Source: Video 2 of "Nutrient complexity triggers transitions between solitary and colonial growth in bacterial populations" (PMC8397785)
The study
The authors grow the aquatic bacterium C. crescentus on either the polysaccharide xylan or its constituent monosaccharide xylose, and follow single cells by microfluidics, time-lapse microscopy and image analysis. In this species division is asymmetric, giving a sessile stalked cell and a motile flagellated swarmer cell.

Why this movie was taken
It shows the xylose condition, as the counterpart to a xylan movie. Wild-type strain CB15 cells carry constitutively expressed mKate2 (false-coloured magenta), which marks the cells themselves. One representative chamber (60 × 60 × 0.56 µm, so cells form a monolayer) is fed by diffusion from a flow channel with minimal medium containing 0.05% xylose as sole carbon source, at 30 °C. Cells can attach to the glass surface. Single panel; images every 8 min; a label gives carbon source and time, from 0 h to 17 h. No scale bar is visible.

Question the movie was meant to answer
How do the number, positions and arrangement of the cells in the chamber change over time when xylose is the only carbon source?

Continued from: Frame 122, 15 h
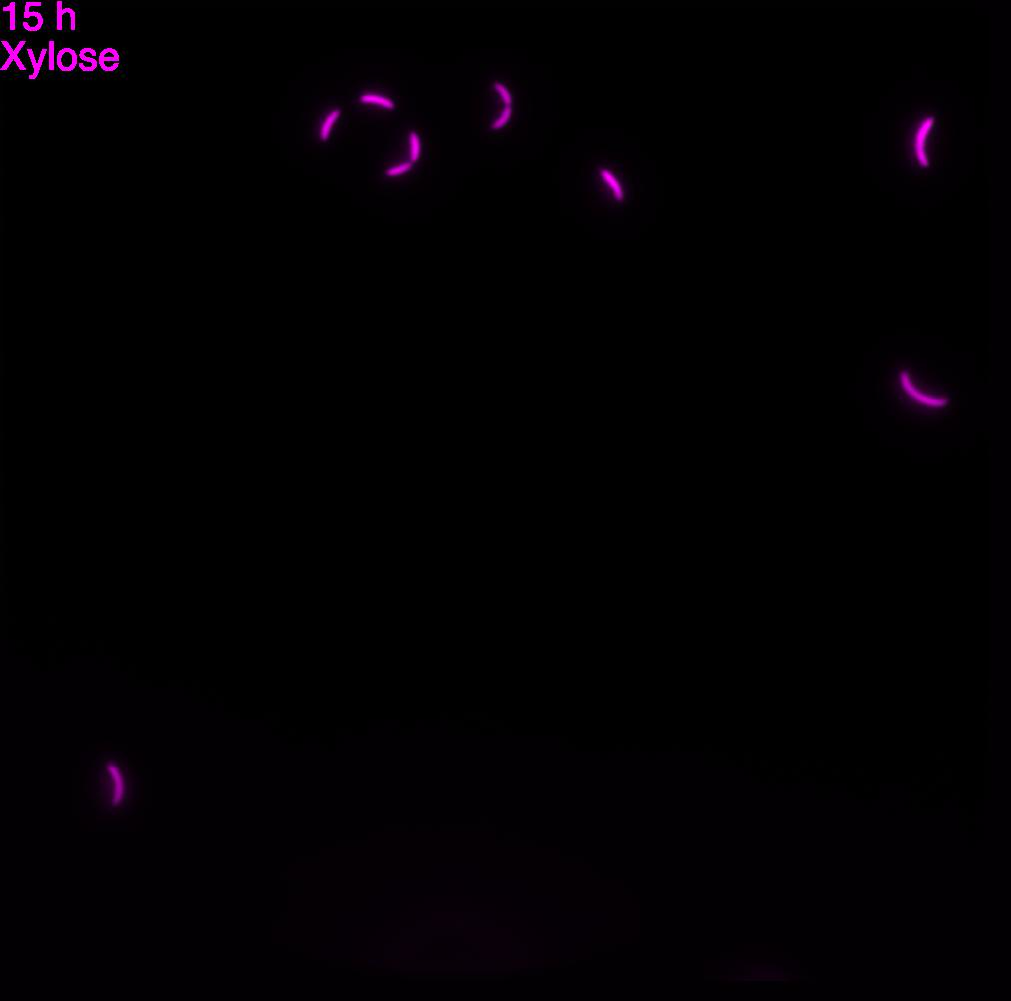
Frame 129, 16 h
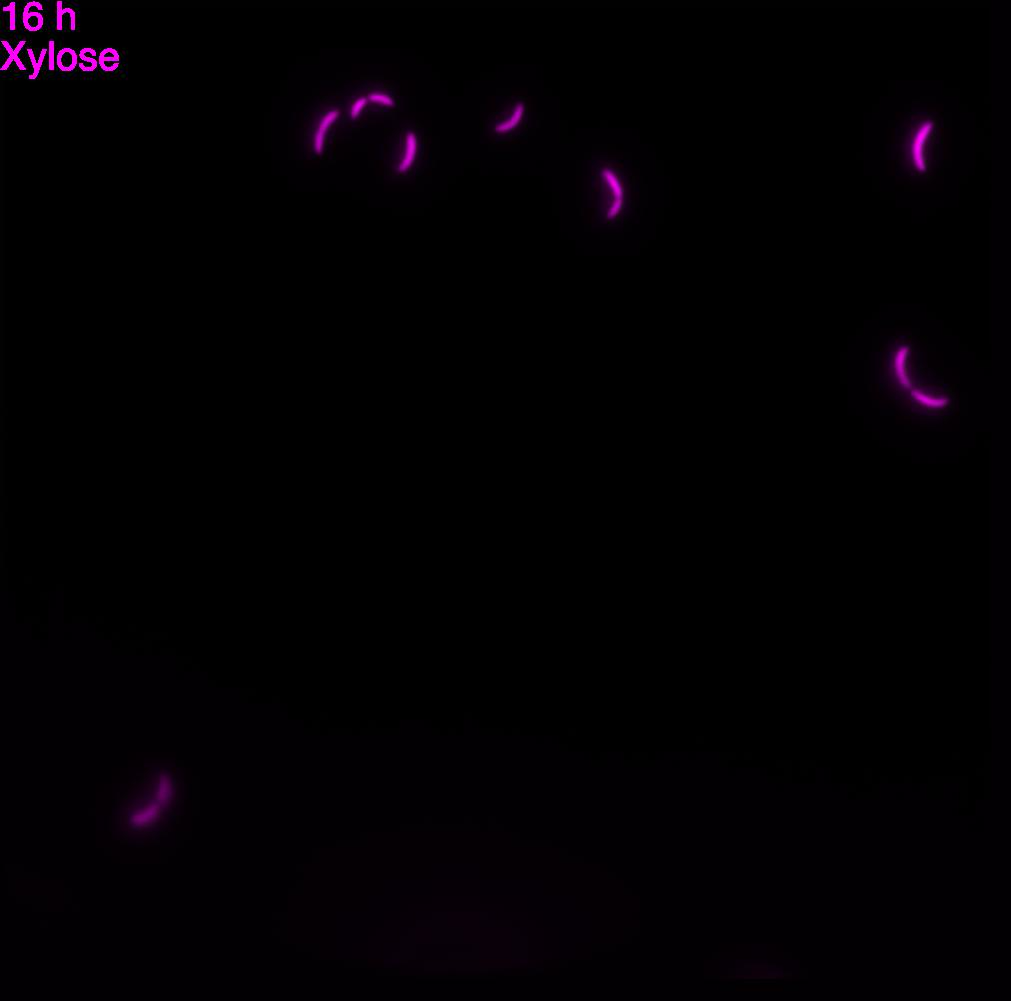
The former drifter has probably become the eighth surface lineage. It has stayed where it stopped for nearly an hour, keeping its outer pole almost still while the opposite pole advanced, growing by nearly half and now splitting into two halves. That fits a cell held at its outer pole, perhaps by a holdfast made after it stopped. It descends, probably, from the second newcomer, so an occasional settler can seed another. Eight lineages spread across the chamber are still not a cluster.

The third group member, second newcomer and nearer distant cell each lost a free half, and none visibly settled. Their retained halves lengthened again. The top group cell has cut off a shorter half and the near solitary cell has pinched and bent, so xylose still supports division.

The swinging distant cell, now constricted, shifted by most of a cell length in the last step. It alone is dim and blurred, so it probably moved during exposure or tilted out of focus. Neither pole stayed put, but it swung in the same way while constricted at an earlier division and came back, so tethering with a daughter's flagellum driving the motion is likelier than detachment.

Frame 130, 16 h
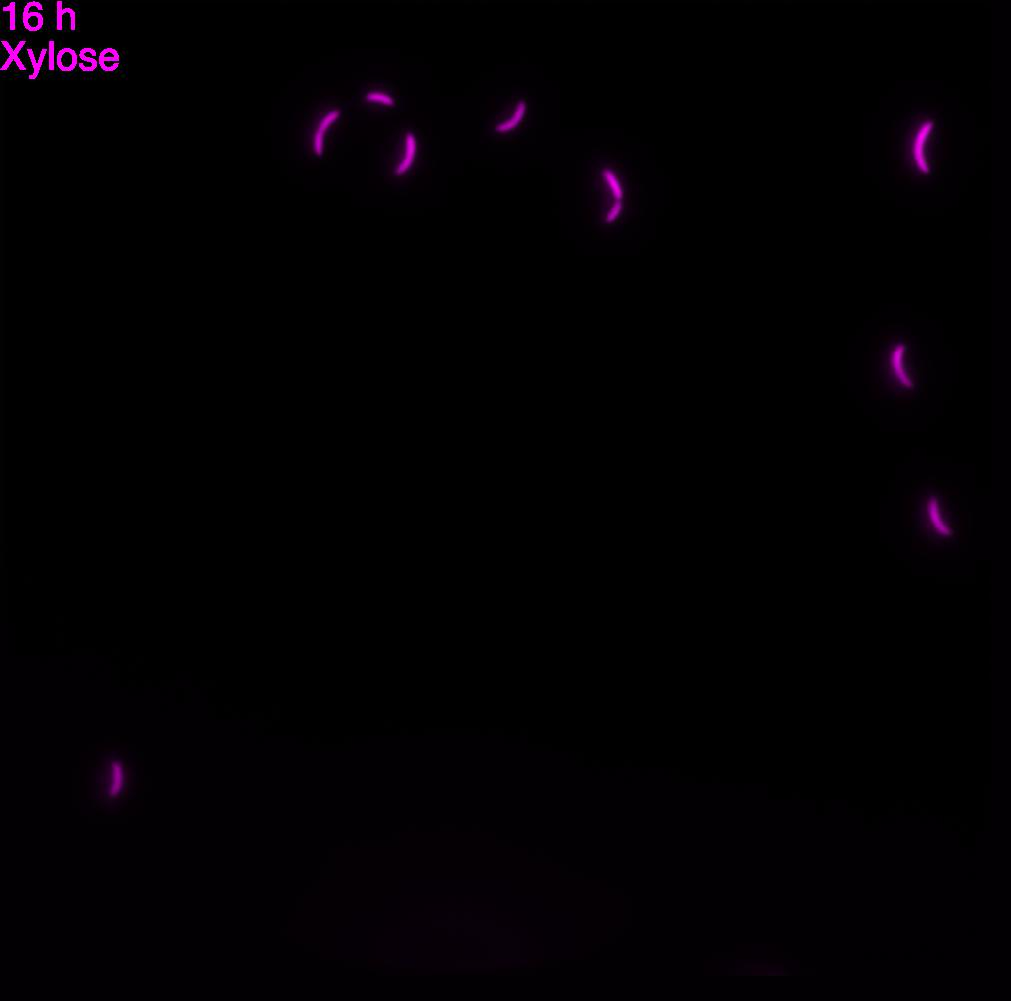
The eighth lineage's two halves have come apart in a telling way: the half at the outer pole, which had stayed still for nearly an hour, has left, while the half at the other, recently advancing pole remains for now. A curved cell matching the lost half lies about 7 µm away. This is the reverse of the pattern elsewhere in the chamber, where the half at the still pole stays and the free half goes. The still pole was therefore held weakly, or not by a lasting holdfast, and this separation does not confirm an attached stalked cell. The moved half is sharp, so it was nearly still during exposure; Brownian motion could carry it this far in about 8 minutes, and swimming is not required.

The top group cell lost its shorter half. The swinging distant cell also lost a half, and the one that stayed is sharp again with its lower pole back within about 0.6 µm of where it was held 16 minutes earlier. It has now swung away while constricted and returned after release, which strongly favours a tether over drifting.

The near solitary cell's halves are now separated or nearly so, while the others lengthened slightly at most. Division continues without clustering.

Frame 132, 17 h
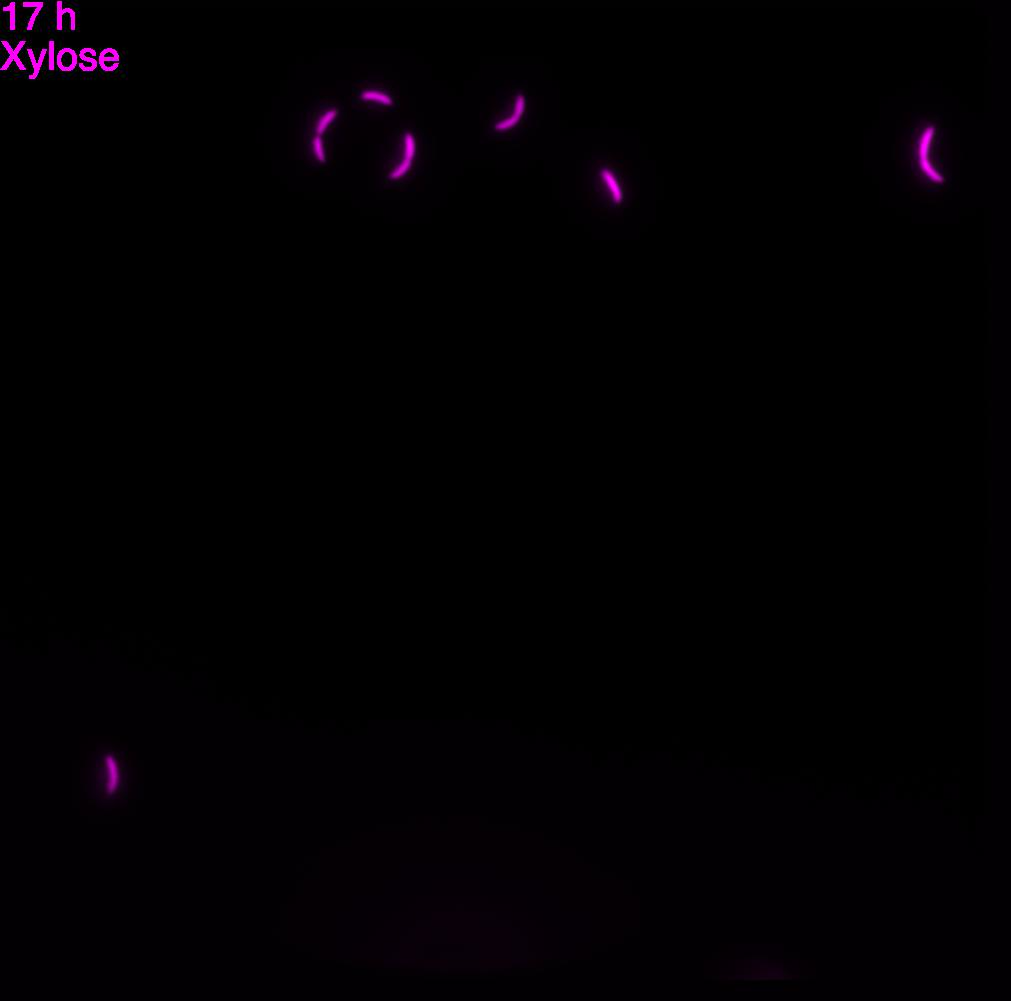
The eighth lineage is gone: the half that had remained and its recently moved sister both vanished within one frame, about 8 minutes, returning the chamber to seven surface lineages. The remaining half had already lost the sister that carried its one still pole, so probably nothing firm was holding it. Nearly an hour in one place, with growth and division, is evidently not proof of permanent attachment. A brief flow pulse could have carried off both loose cells while anchored neighbours stayed, though separate departures, including swimming, are possible.

The swinging distant cell, by contrast, has stayed within about half a micrometre and lengthened slightly, as a tethered cell should. The near solitary cell released its shorter half and kept the half at its anchored end. The top group cell's left neighbour has pinched into two, and the third group member and nearer distant cell elongated, the latter kinking mid-cell.

After 17 h of continued division, five founding lineages have become only seven. Xylose supports growth here, but most progeny leave and no dense cluster forms.

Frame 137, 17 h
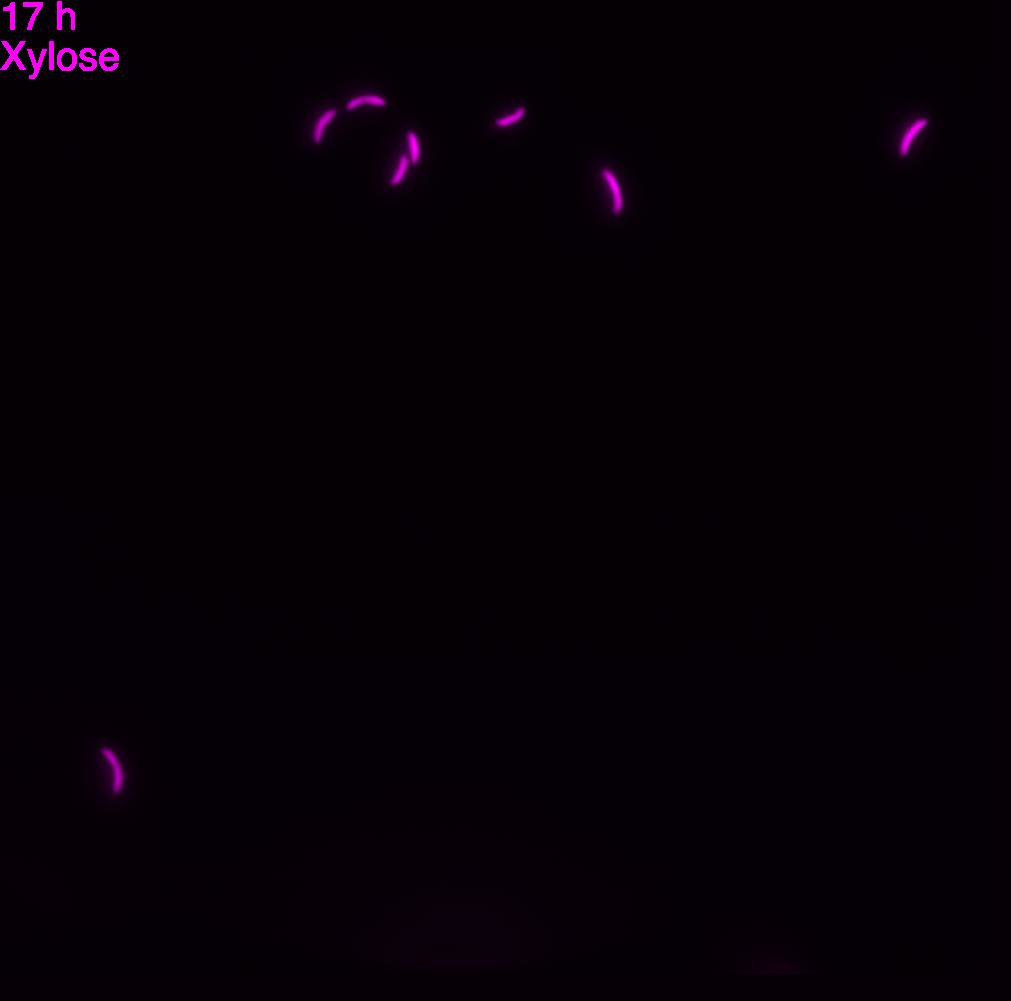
Three attached cells released daughters over about 40 minutes, and none settled in the chamber. The top group cell's left neighbour shed its free half within the first 8 minutes. The second newcomer and nearer distant cell then pinched, bent sharply at the constriction and lost their free halves between the same two frames. Since both had already separated or nearly so, the coincidence may be chance, although a brief flow pulse could have helped. The second newcomer kept the same anchored pole as in its earlier releases, so unlike the lost eighth lineage its hold has survived repeated divisions, probably because it made a strong holdfast.

The third group member has divided, its halves still touching. The top group cell and near solitary cell lengthened clearly. So did the swinging distant cell, while staying in place, which further favours attachment over drift. Seven surface lineages persist: growth on xylose continues late in the movie, but production of daughters still does not become local accumulation.

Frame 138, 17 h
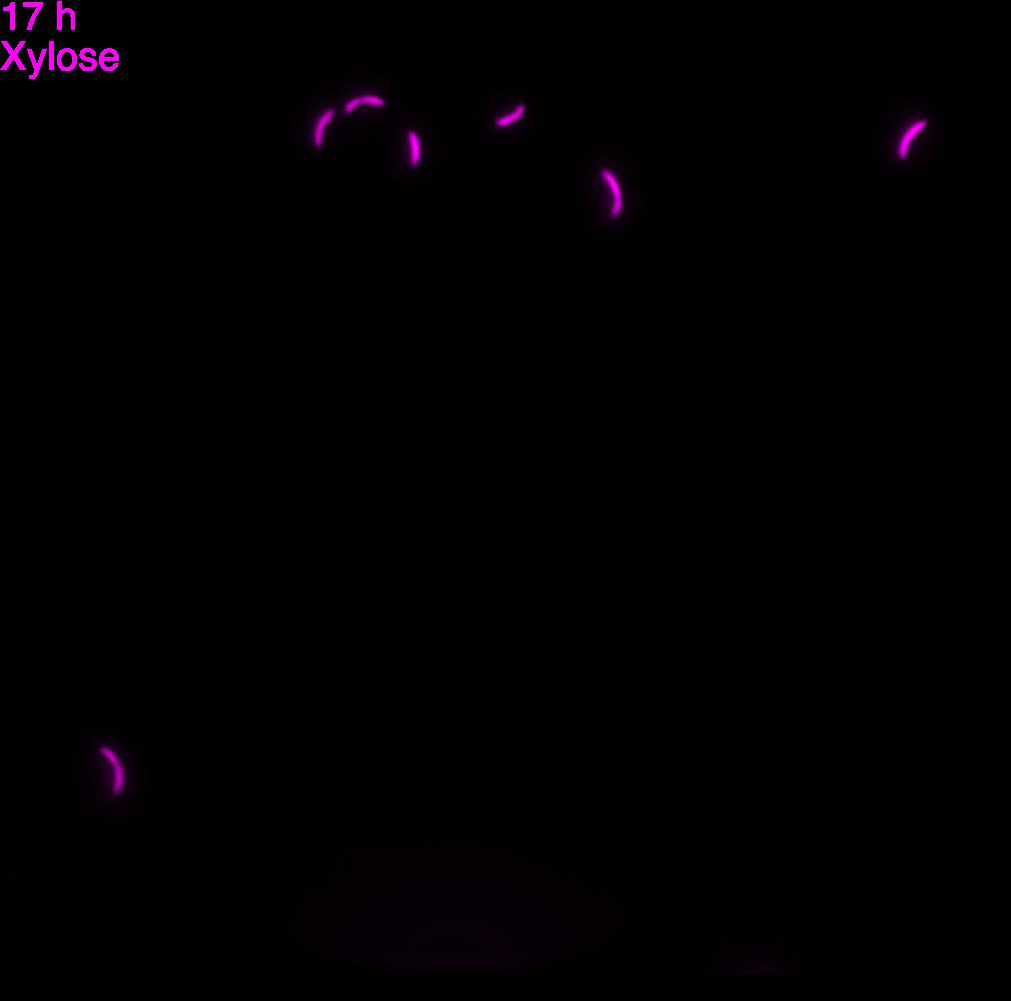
The third group member has completed its release: the half that was touching it in the previous frame is gone about 8 minutes later, while the other half stays put at almost the same angle. This was the only release in the interval, so a flow pulse sweeping the chamber is not needed to explain it. A swarmer leaving once cell separation finished is likelier, although its exit was not caught and no matching cell appears elsewhere.

The near solitary cell is now bending about two-thirds of the way along, with a slight dip in mKate2 there. It is probably starting to constrict, off-centre as in earlier rounds. The top group cell shows a fainter sign of the same, and its left neighbour has lengthened slightly.

Each of the seven lineages is now a single body, still widely spaced. On xylose, attached cells therefore go on producing daughters at 17 h, and the departure of those daughters, more than any lack of growth, keeps the chamber sparse.

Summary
On xylose, these *Caulobacter* cells work as anchored producers that export nearly all their offspring. Five founders grew slowly at first; the first divided by 2 h and all had divided by 6 h. In the clearest divisions the half at the anchored pole stayed and restarted growth, while the free half vanished within a few frames. One departing daughter left a trail of about 46 µm from its mother across the chamber in a single exposure, as only a swimming cell would be expected to do. This fits the known stalked/swarmer asymmetry, although stalks, holdfasts and flagella were never resolved. After the first slow round, established cells usually released a daughter every 70–100 minutes, out of step with one another.

Settlement was rare: of about 55 releases, two added lasting lineages. A newcomer joined beside the original pair at about 10 h and divided by 12 h. A second, probably the long daughter followed at 13 h, settled at about 14 h. A third stayed in one place for nearly an hour and divided, but the half at its still pole left first and the other soon after. Seven lineages remained at the end, still elongating and dividing. Departure, not starvation, kept numbers low.

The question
For this chamber the movie answers clearly. Cell number stays low: five at 0 and 6 h, six lineages at 12 h, seven plus an unattached cell at 15 h, and seven at 17 h. The 12 and 15 h frames contain about ten bodies because some divided halves have not yet left. Founding sites stay occupied, with modest shifts. A loose group of three forms around the original pair, one newcomer persists between it and the near solitary cell, and most of the chamber remains empty.

The matching xylan movie shows the alternative: over the same 17 h, a single isolated founder builds a packed, roughly round group covering about 70 times its area. The contrast is therefore in whether daughters stay, not in whether cells grow. Why they leave on xylose is answered only partly. Most exits happened between frames, and one chamber per sugar cannot show how variable the outcome is.

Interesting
First, anchored poles shift slowly over 17 h: about 4 µm for the swinging distant cell and 1–2 µm for the other founders, in different directions, so this is not movement of the whole field. Lengthening stalks could carry bodies away from fixed holdfasts, and the swinging cell twice swung off while constricted and returned to the same spot, as on a tether. Holdfast slippage could contribute. My confidence is moderate for tethering, low to moderate for stalk growth. Labelled lectin on holdfasts, phase imaging and stalk-deficient mutants would test this. The holdfast's role needs care: in the companion xylose movie of NA1000, a holdfast-minus strain [PMC5362036], some cells also keep their places for hours, so a shallow chamber alone can retain cells.

Second, the daughters that lingered were unusually long and probably formed one line, from the inner founder, which had become the long curved cell, to the second newcomer to the lost eighth lineage. Delayed septation may yield daughters that swim poorly or attach early, and attachment strength evidently varies. Confidence is low, with so few cells. Tracking FtsZ, flagella and holdfasts at faster frame rates, or mildly delaying division, would test it.

Third, growth sped up. In two founders followed throughout, the elongation doubling time fell from about 3.5–4.5 h before their first divisions to about 1.5–1.8 h later. Founders may have been adapting to xylose or maturing from swarmers. Since elongation itself quickened over successive cycles of cells already attached and dividing, adaptation seems likelier. Confidence is moderate to high for the speed-up, low to moderate for its cause. Xylose-pregrown or synchronised founders, with a *xyl* promoter reporter, could separate these.

